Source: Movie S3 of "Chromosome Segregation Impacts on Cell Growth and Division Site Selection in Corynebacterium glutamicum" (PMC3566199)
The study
The authors film single cells of the rod-shaped bacterium C. glutamicum growing in microfluidic chambers and measure elongation, length at birth, division timing and septum position. They compare wild type, a DivIVA-mCherry strain, and DivIVA-mCherry strains lacking parA or parB, two genes of the chromosome partitioning system. C. glutamicum has no recognisable Min or nucleoid occlusion system.

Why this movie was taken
It is the parA deletion example, to set beside the movies of wild type, the DivIVA-mCherry parent and the parB deletion. Red is DivIVA-mCherry, expressed from its native promoter; it marks the cell poles and mature division septa, which become new poles. Grey is the transmitted-light image of the cells. DNA staining is not mentioned for this movie. Single panel; cells in BHI medium at 30°C under continuous flow; one image every 5 min for 7 h. No clock or scale bar is visible in the frames supplied.

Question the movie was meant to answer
How do cells without parA grow, and where and when do they divide, over several generations?

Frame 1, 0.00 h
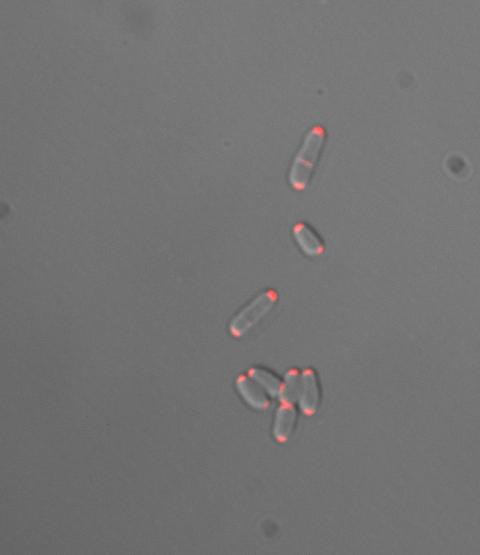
Corynebacterium glutamicum is a rod that elongates at its tips: DivIVA gathers at the strongly curved poles and recruits the machinery that inserts new cell wall there, leaving the side walls largely inert. DivIVA also enters the maturing septum, so each division gives both daughters a new growth pole. From other work, ParB bound near the chromosome origins, together with the ATPase ParA, moves the origins toward the poles, where ParB contacts DivIVA. With no recognisable Min or nucleoid occlusion system, chromosome position is a plausible cue for septum placement; deleting parA tests how growth and division fare when segregation is disturbed.

Eight cells are present, already differing in length and at different cell cycle stages. DivIVA-mCherry caps both poles wherever they can be resolved, so polar targeting does not require ParA. The longest cell carries a DivIVA band across its width, a maturing septum set clearly off-centre, which would yield daughters of unequal length. Another long cell has no clear septum, only a faint internal spot, and its poles carry unequal DivIVA. The five clustered cells are probably recent siblings, their angled packing fitting the snapping separation known in corynebacteria. DNA is not visible, so which cells inherited chromosomes remains unknown.

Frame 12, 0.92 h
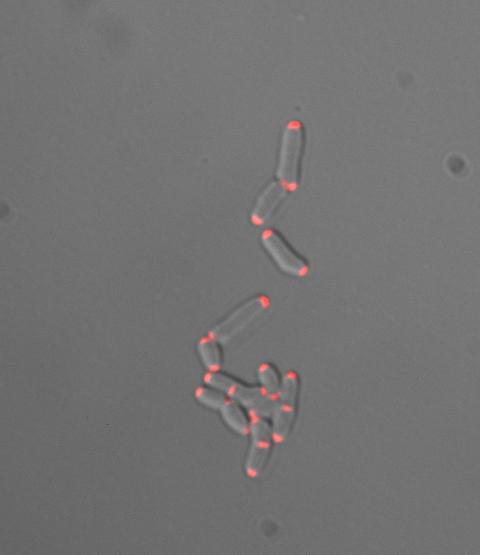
Septa that DivIVA marks mature into new poles within minutes, and each cell then separates abruptly. The longest cell and the other long cell both snapped by 0.33 h, bending at the septum. The second cell's faint internal spot was therefore probably a nascent septum. It became a band by 0.17 h, close to one pole, and left a short daughter beside one about twice its length. Without ParA, septum placement varies, perhaps because chromosome position is a less reliable cue.

The five clustered cells all had DivIVA bands by 0.75 h, within about 15 minutes of one another, which supports shared ancestry. Several had bent by 0.92 h, while the outermost still held a straight, near-central septum. Unequal division is thus common but not universal.

The isolated short cell lengthened by roughly half without a visible septum. The short daughter also grew, though it added less than its sibling. This argues against early arrest but cannot show whether it carries a complete chromosome.

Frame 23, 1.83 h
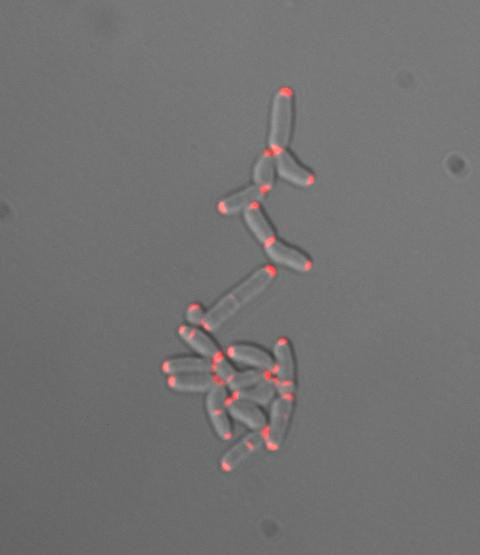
Without ParA, some cells now place septa so close to a pole that division cuts off a minicell. The long sister from the earlier unequal division built a DivIVA band beside its younger pole by 1.08 h and snapped there by 1.42 h, releasing a nearly round cell. That minicell has DivIVA but has not visibly lengthened since. It probably lacks a chromosome, though DNA is not visible. Its large sibling kept elongating and is assembling a faint band nearer its middle, so the misplaced division did not stop its cycle.

The earlier short daughter also lengthened, then formed a septum near its younger pole by 1.67 h; at least two clustered cells show similar off-centre bands. The topmost cell erred less: its band of 1.08 h lay about 40% of its length from the younger pole, and it bent there by 1.33 h. Poorly segregated DNA might leave the younger end empty and permissive, but nothing here reports DNA, and in *C. glutamicum* the division machinery often assembles over unsegregated DNA (PMC3989709).

Other cells divided closer to the middle, including the isolated short cell. It took about 20 minutes from first DivIVA spot at 1.00 h to separation by 1.33 h, much like the polar septum, so completion does not depend on placement here.

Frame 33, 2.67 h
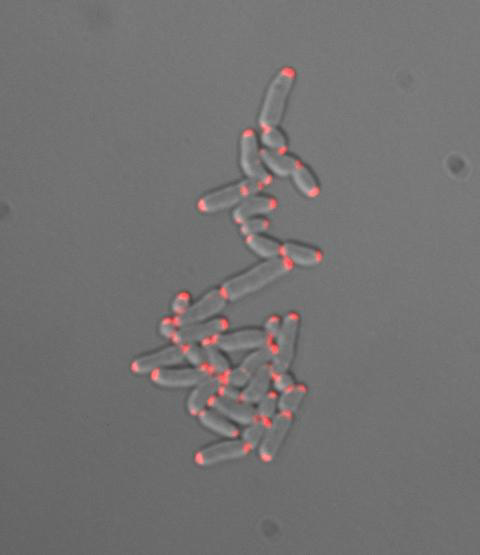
The parA-less cells go through another round of division, and the faulty step remains septum placement. The topmost cell assembled a DivIVA band near its younger pole by 2.00 h and snapped by 2.33 h, leaving a daughter less than half its sister's length. The short daughter at the cluster's edge completed the septum it had begun near its younger pole, releasing another nearly round minicell by 2.00 h. A third came off the inward, younger end of a cell at the top of the cluster by 2.33 h. The smallest daughters so far therefore all come from younger ends, which strengthens the suspected bias; misplaced chromosomes remain a plausible but unseen cause.

The large cell that shed the first minicell matured its fainter band and divided by about 2.25 h into two long, moderately unequal daughters. Its cycle therefore continued, and it probably kept a chromosome. The first minicell has DivIVA yet still shows little lengthening, consistent with missing DNA, although DivIVA alone is evidently not enough for rapid growth.

Other cells divided near the middle, so without ParA, placement is variable rather than uniformly wrong.

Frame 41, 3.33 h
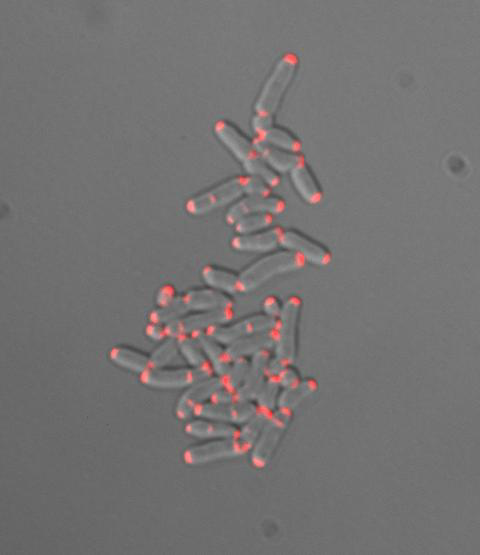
Septum timing and septum placement come apart in the two long sisters born at about 2.25 h. Both assemble DivIVA bands by 2.92 h and both have snapped by 3.25 h. One divides near its middle, while the other divides close to its younger pole, releasing a daughter about half its sister's length. The cue to divide thus probably does not depend on ParA in the way placement does, perhaps because growth and replication continue while origins are mispositioned.

The topmost cell repeats its earlier error: a band appears beside its younger pole by about 2.92 h and is cutting off a very small cell by 3.33 h. This adds to the younger-end bias, now seen in successive cycles of one lineage. Its previous short daughter has clearly lengthened, so small birth size alone does not stop growth. The roundest minicells at the cluster's edge barely lengthen despite polar DivIVA, consistent with missing DNA. Other cells still divide near the middle.

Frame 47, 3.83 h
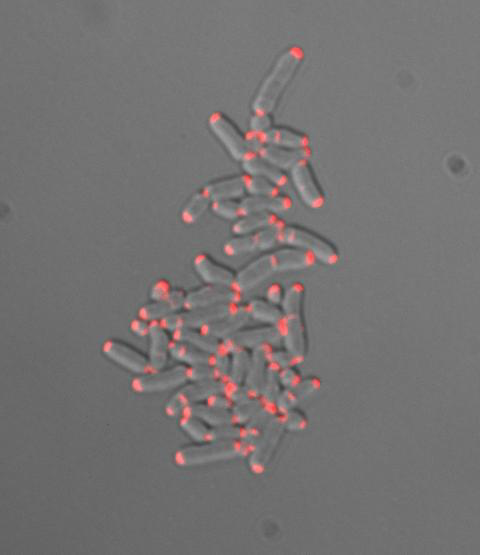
Septum placement without ParA still varies between sisters, and the younger-end bias does not hold generally. In one sister pair below the upper group, both cells build DivIVA bands by 3.58 h: one near its middle, now bending there, the other almost against its younger pole. Similar timing with different placement again suggests that positioning is the ParA-sensitive step. A cell at the left flank of the upper group divided off-centre by 3.75 h toward its outward, probably older pole, while the lowest-right cell of the cluster snapped off a short cell at its inward end by 3.58 h. Misplaced chromosomes could leave either end open to division.

The long cell above the cluster assembled a faint band only slightly off its middle, first clear at 3.67 h. The topmost cell lengthened noticeably, but its newly cut-off small neighbour barely did, like the older round minicells. Missing DNA remains a plausible explanation, though unseen here; growth and division elsewhere argue against general ill health.

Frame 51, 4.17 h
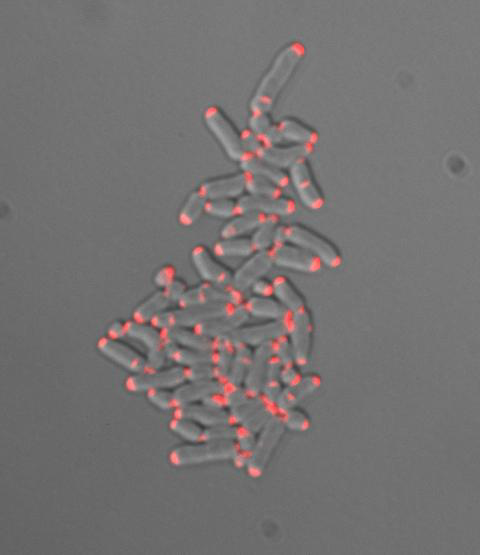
The topmost lineage keeps near-regular time while repeating its placement error. Its DivIVA band appears beside the younger pole at about 3.92 h and sharpens by 4.17 h, following bands near that end at about 2.00 and 2.92 h. This cell therefore starts a late-stage septum roughly hourly without ParA. Its chromosome may stay toward the DivIVA-rich older pole, leaving the younger end permissive, though DNA is unseen.

Two other cells, at the cluster's left flank and just above it, also build bands near their inward, probably younger ends by 4.08 h. The bias thus recurs without being universal: the lower-right cell of the upper group forms a near-central band by 4.00 h, and the long cell above the cluster snaps near its middle by 3.92 h.

The left-flank curved cell snaps by 4.17 h, about 15–20 minutes after its band became discernible, so septum maturation remains fast. The small cell below the topmost one and the rounded minicells barely lengthen; neighbours merely push some of them aside.

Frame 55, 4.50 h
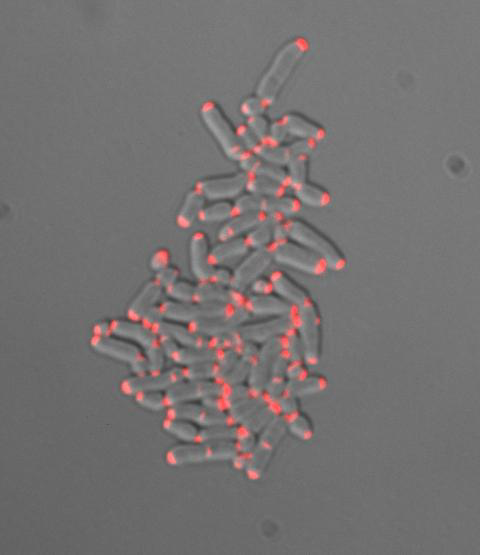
The parA-less cells complete the septa begun earlier, and three of them lose a short end. The topmost cell snaps at its younger-end septum by 4.42 h, about an hour after its previous such division, leaving a small, nearly round daughter. The cells at the left flank and just above the cluster also release short cells from their inward ends by 4.42 h. In each, the larger sister keeps most of the cell body and a DivIVA-rich older pole, so it probably retains the chromosome, though DNA is unseen.

Elsewhere the same machinery divides more evenly: the right-hand cell of the upper group snaps near its middle only between 4.42 and 4.50 h, and the two lowest cells build bands nearer their middles from about 4.25–4.33 h. Several of these septa took 20–30 minutes from visible band to separation, at both central and polar sites, so speed does not track misplacement. The topmost lineage is slowing, however: its band-to-separation time has risen from about 15 minutes in its 1.08 h round, through about 20 and 25, to 30 minutes now.

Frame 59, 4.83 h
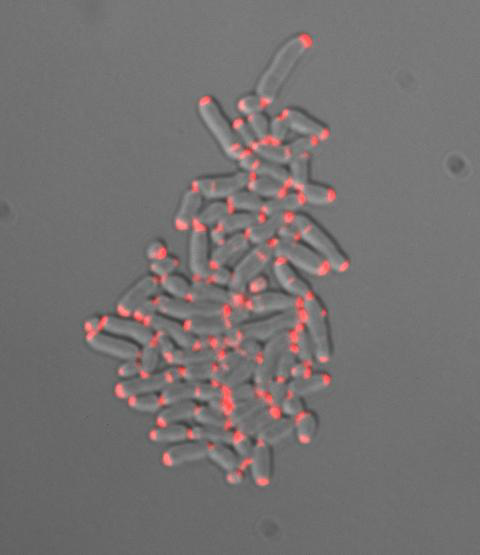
The colony continues to split its cells at both well-placed and misplaced septa. The two lowest cells finish their near-central divisions, the right one bending apart by 4.58 h and the left one by 4.67 h. A cell just above them follows by about 4.75–4.83 h, so late septation still takes roughly 20–25 minutes here.

New DivIVA bands in the upper group are mostly off-centre. One appears by 4.67 h toward the upper end of an obliquely lying cell. By 4.83 h another marks the left-flank cell near the end made at its 3.75 h division, and a fainter one lies toward the inward end of a long right-hand cell. The first two are clear, while the last may still be maturing. This again suggests unreliable positional information.

The topmost cell elongates only modestly and has no new band yet. Its latest small daughter looks slightly longer, though turning could contribute. The round minicells shift or rotate without clear growth, still consistent with missing DNA, which is unseen.

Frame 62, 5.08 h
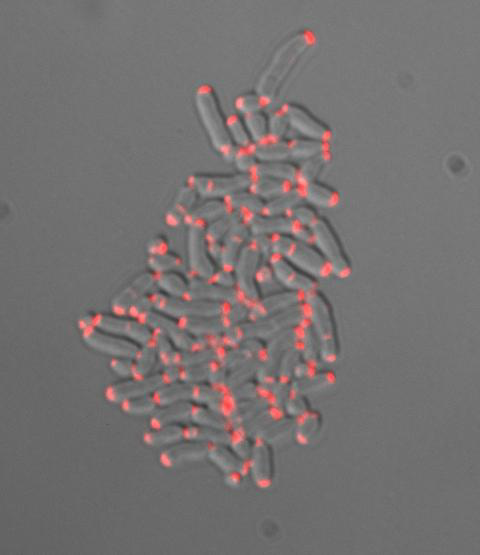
The parA-less cells keep placing septa near one end, and two of the off-centre septa flagged at 4.83 h have probably reached separation. The oblique cell in the upper group swings nearly upright by 5.00 h, leaving a short piece at its former upper end. The long right-hand cell bends away from a small inward cell by 5.08 h, confirming that its faint band was a real septum. The left-flank cell's sharper band has not yet split it.

A short cell just below that one builds a DivIVA band from about 5.00 h beside its outward, DivIVA-rich pole. Strong polar DivIVA therefore does not prevent nearby septation, and the site may instead reflect where DNA is absent, though DNA is unseen. The neighbour of the long right-hand cell also gains an inward-end band.

The topmost cell lengthens slightly but has no clear band, so its roughly hourly rhythm is slipping. The round minicell in the central gap is displaced without evident growth.

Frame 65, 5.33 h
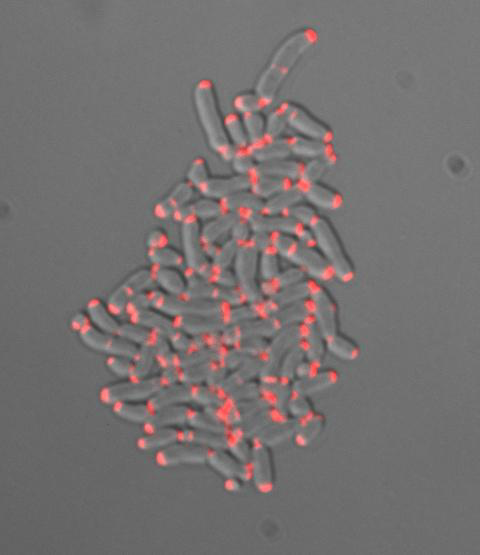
The topmost lineage changes its pattern: its septum now forms close to midcell. DivIVA is a faint spot by 5.17 h and a band by 5.33 h, only slightly nearer the younger pole. It comes about 75 minutes after the previous band, rather than roughly an hour. Without ParA, placement therefore varies between cycles of one cell, not just between cells. Further elongation may have let its DNA settle or replicate differently, though DNA is unseen.

Other cells show the same mixture. The left-flank cell of the upper group splits by 5.17 h, about 20 minutes after its band became clear, releasing a short end. A right-flank cell snaps by 5.25 h, and its outward daughter is about half its sister's length. By contrast, a cell beside the central gap and one at the cluster's left tip divide near their middles, by 5.25 and 5.33 h. The latter's neighbour then shows a faint, roughly central band.

The round minicell in the gap is pushed aside as its neighbour divides, without clear growth.

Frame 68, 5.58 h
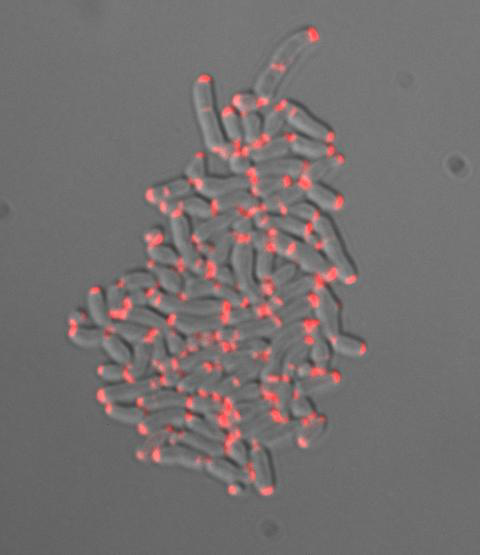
The cells keep finishing septa at variable positions, and speed again does not follow placement. At the cluster's left edge, a curved cell folds sharply at its slightly off-centre septum by 5.42 h, leaving a somewhat shorter outward daughter. The left-tip neighbour, whose faint central band was just visible at 5.33 h, snaps between 5.50 and 5.58 h into similar daughters. By contrast, the topmost cell's near-midcell band strengthens but remains uncut about 25 minutes after its first spot, so a central septum is not necessarily a fast one.

The tall cell standing at the upper group's left edge has a faint band from about 5.50 h, only slightly nearer its DivIVA-rich outer pole than its middle. At about 4.4–4.9 h it had formed a DivIVA band beside its inward, younger end and apparently cut off a tiny piece there, so its septum site too has shifted from near-pole to near-middle between cycles, as in the topmost cell. Persisting or recovering chromosome replication could explain this, though DNA is unseen. The round minicell in the central gap still does not grow.

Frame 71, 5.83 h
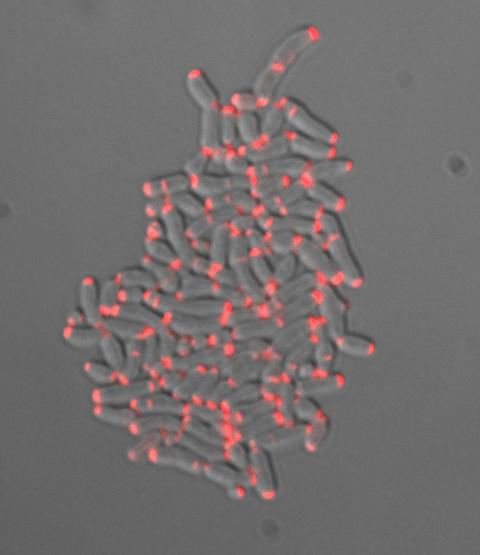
The parA-less cells keep dividing, and the tall cell at the upper group's left edge completes a septum quickly at a reasonable site. Its faint band of 5.50–5.58 h sharpens, and the cell snaps between 5.75 and 5.83 h, bending at the new poles. The outward daughter is only modestly shorter than its sister, so this cell has gone from an apparent cut beside its inward pole to a near-even division, perhaps because its chromosome copies happened to separate, though DNA is unseen.

Two flank cells still misplace septa. The short cell below it on the same flank keeps the band that appeared near its outward pole at about 5.00 h, still uncut after 50 minutes, and the long right-hand cell gains one from about 5.67 h, roughly a third of the way from its inward end.

The topmost cell behaves differently: about 40 minutes after its first DivIVA spot it remains uncut, and its elongation has all but stopped by about 5.6 h, after steady lengthening until then. Its pale outline could mean stalled growth or damage, although focus could contribute. Its small neighbour likewise stays short, and its DivIVA signal has begun to spread along its body.

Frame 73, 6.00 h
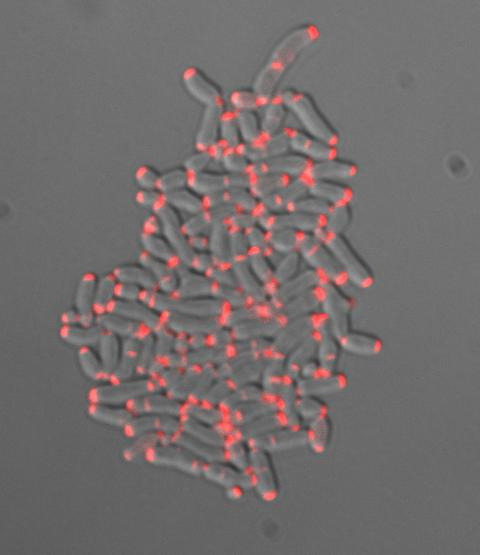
Both misplaced septa on the flanks now complete, and each cuts off a small end. The cell at the upper group's left edge is still straight at 5.92 h but has snapped by 6.00 h, freeing a short, rounded outward daughter that keeps a strong DivIVA cap. Its band dates from about 5.00 h, so this septum needed about an hour. The long right-hand cell is bending by 5.92 h and has separated by 6.00 h, its smaller inward part swinging out of line with the longer outward sister, only 15–20 minutes after its band appeared. Two off-centre septa can therefore differ widely in speed, so distance from midcell alone does not set it.

New bands show the same scatter in placement. A cell on the upper right flank gains a nearly central band, while the neighbour of the long right-hand cell gains one roughly a third of the way from its inward end.

The topmost cell remains uncut about 50 minutes after its first DivIVA spot, with no clear lengthening and some signal spread along its body. This strengthens the case for stalled growth or damage, rather than simply slow septation, although the cause is not visible.

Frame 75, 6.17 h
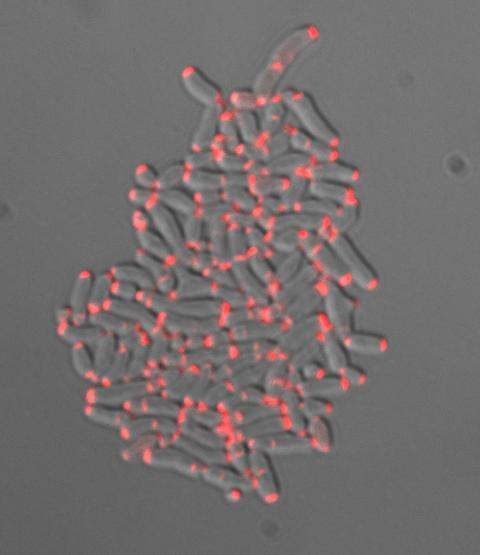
The colony adds another unequal division while most visible septa keep maturing. A right-flank cell was still roughly straight at 6.08 h, with a DivIVA band that had been visible since about 5.67 h. By 6.17 h it has snapped, and its lower daughter has swung outward at roughly half its sister's length, so this off-centre septum took about 30 minutes. An oblique cell in the upper group also swings upright by 6.17 h; it may have been freed by separation or simply pushed by neighbours.

The neighbour of the long right-hand cell keeps its inward-end band but remains straight. The small cell below the topmost one gains a faint internal DivIVA spot, so it may yet divide.

The topmost cell stays uncut an hour after its first spot, without lengthening. It, its small neighbour and two cells at the lower margin show DivIVA signal spread along the body, suggesting that a few cells are losing normal polar organisation or are damaged, while the rest grow.

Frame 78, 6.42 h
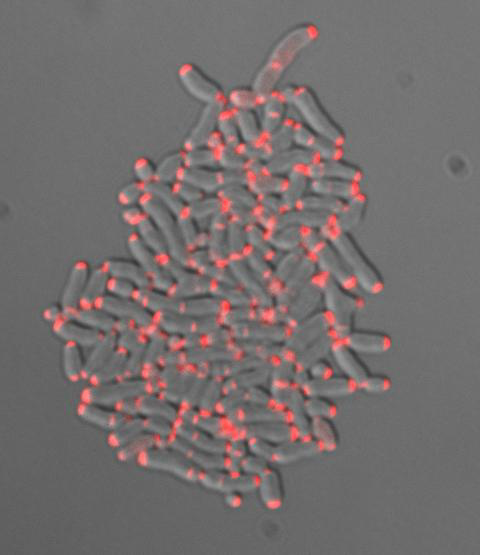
The parA-less cells still divide at scattered positions, and inside the crowded colony two neighbours are now placing septa well. In these side-by-side cells in the middle of the cluster, faint DivIVA bands appear by 6.25–6.33 h and sharpen by 6.42 h, both near midcell. Their similar timing and position suggest they are siblings whose chromosomes separated well by chance, though DNA is unseen. At the lower right margin, by contrast, a straight cell has bent by 6.33 h at a septum about a third of the way from its inward end. The cell at the bottom of the cluster snaps by 6.42 h, and its two daughters swing out of line.

The topmost cell remains uncut and no longer, about 75 minutes after its first spot, so it looks arrested rather than slow. The small cell below it turns its spot into a band. Growth inside the colony pushes flank cells and a left-tip minicell outward; the gap minicell moves without clearly growing.

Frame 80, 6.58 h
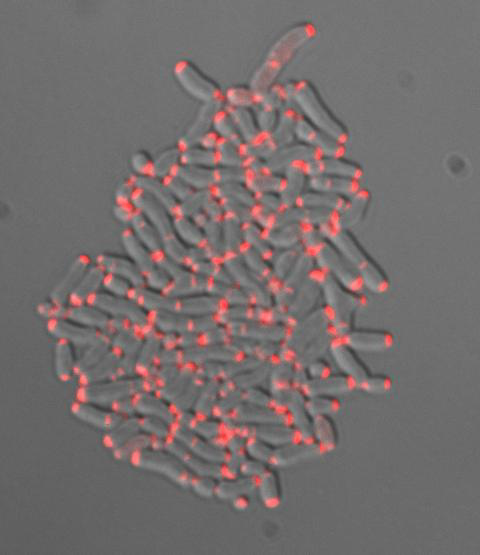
The parA-less cells go on starting and finishing septa at scattered sites. At the bottom of the cluster, a cell still straight at 6.42 h has bent apart at its DivIVA band by 6.50 h, leaving a daughter roughly 60% of its sister's length. On the left flank of the upper group, a long cell gains a faint band by 6.58 h about a third of the way from its inward end, while the shorter cell beside it forms one near its outward end from about 6.50 h. Neighbours in the same surroundings thus place septa toward opposite ends, which argues against a local nutrient or crowding cause.

The paired central cells keep their near-midcell bands without visible separation about 20 minutes on, though packing could hold finished daughters in line.

The short rounded cell on the upper left flank keeps its DivIVA on one side, but that cap now faces inward. Neighbours probably rolled the cell; the protein need not have relocated. The topmost cell remains uncut and no longer, about 85 minutes after its first spot, further supporting arrest.

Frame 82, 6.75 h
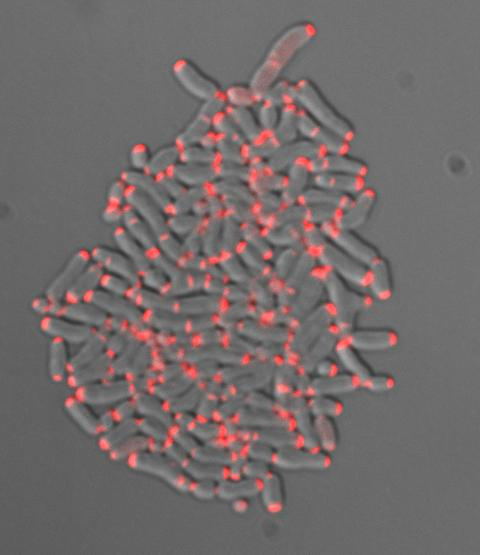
The parA-less colony goes on cutting itself at uneven positions, and a right-flank cell again shows that separation is a sudden mechanical step. It is still straight at 6.67 h with an off-centre DivIVA band, then bends sharply there by 6.75 h, leaving an outward daughter about two-thirds of its sister's length. At the lower-left edge, another cell has snapped off a short inward piece by 6.67 h. The two left-flank bands persist uncut, and the paired central cells still look joined about 30 minutes after their bands appeared.

The short rounded cell on the upper left flank flips its DivIVA cap outward between 6.67 and 6.75 h, which supports rolling rather than protein relocation.

The topmost cell remains uncut about 95 minutes on, with more uniform signal along its body. Its small neighbour loses distinct polar spots, and the minicell at the bottom edge also looks more diffuse, though rotation could explain the latter. Polar organisation is probably failing in these few cells.

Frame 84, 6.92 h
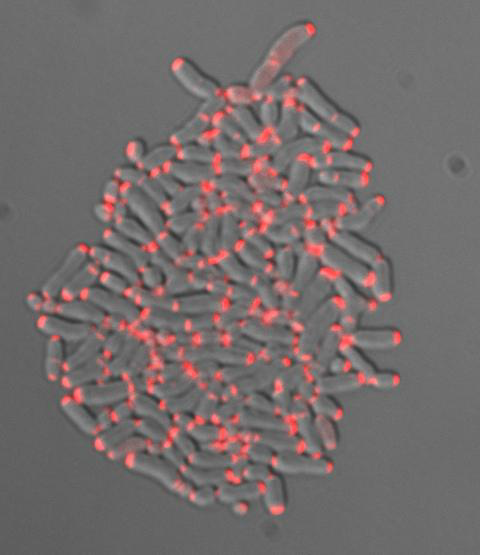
The parA-less cells complete two more uneven divisions side by side. On the left flank of the upper group, both cells that were still uncut at 6.75 h have separated by 6.83 h: the long one parts from a short inward daughter, its outer daughter swinging out of line, and the shorter one loses a small piece at its outward end. Bands first seen at 6.50–6.58 h thus finished in about 15–20 minutes. On the upper right flank, the long outer cell gains a faint DivIVA band by 6.83 h that is clearer at 6.92 h. It lies roughly a third of the way from the outward pole, again off-centre toward what is probably the older end. The two side-by-side cells in the middle of the cluster still hold near-midcell bands, perhaps because packing keeps finished daughters aligned.

Growth inside the colony keeps pushing edge cells outward: a short right-flank cell swings further out.

The topmost cell remains uncut and no longer about 105 minutes after its first spot. It keeps one bright polar cap despite the signal along its body, so its polar organisation is only partly lost. Its small neighbour also shows no growth.

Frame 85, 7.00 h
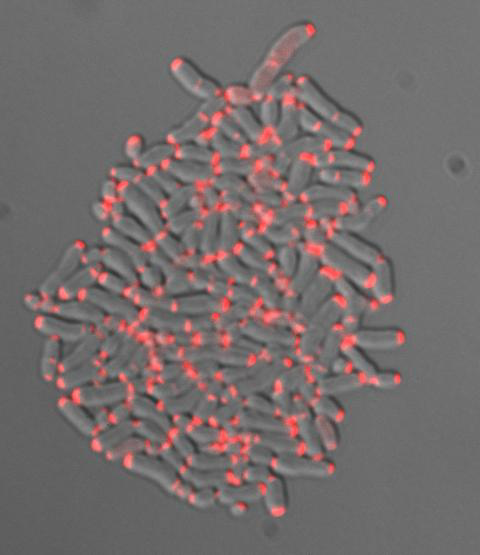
The parA-less colony ends the movie still growing and dividing, with no clear new separation in these five minutes. Cells at the edge move slightly outward as those inside elongate and push on them. The long outer cell on the upper right remains straight, keeping its DivIVA band about a third of the way from its outward pole. The cell projecting at the upper left shows a faint internal band, probably a nascent septum near its middle. The two central cells still hold near-midcell bands after about 45 minutes, so crowding may be hiding finished divisions.

The topmost cell is still undivided about 110 minutes after its first spot, and the round minicell in the gap moves without clear growth.

Over seven hours, loss of ParA left polar DivIVA targeting and septum completion working in most cells, while septum placement varied widely. Faulty chromosome positioning is the likeliest cause, but DNA was never visible, and comparison with the parent strain is needed to measure the defect.

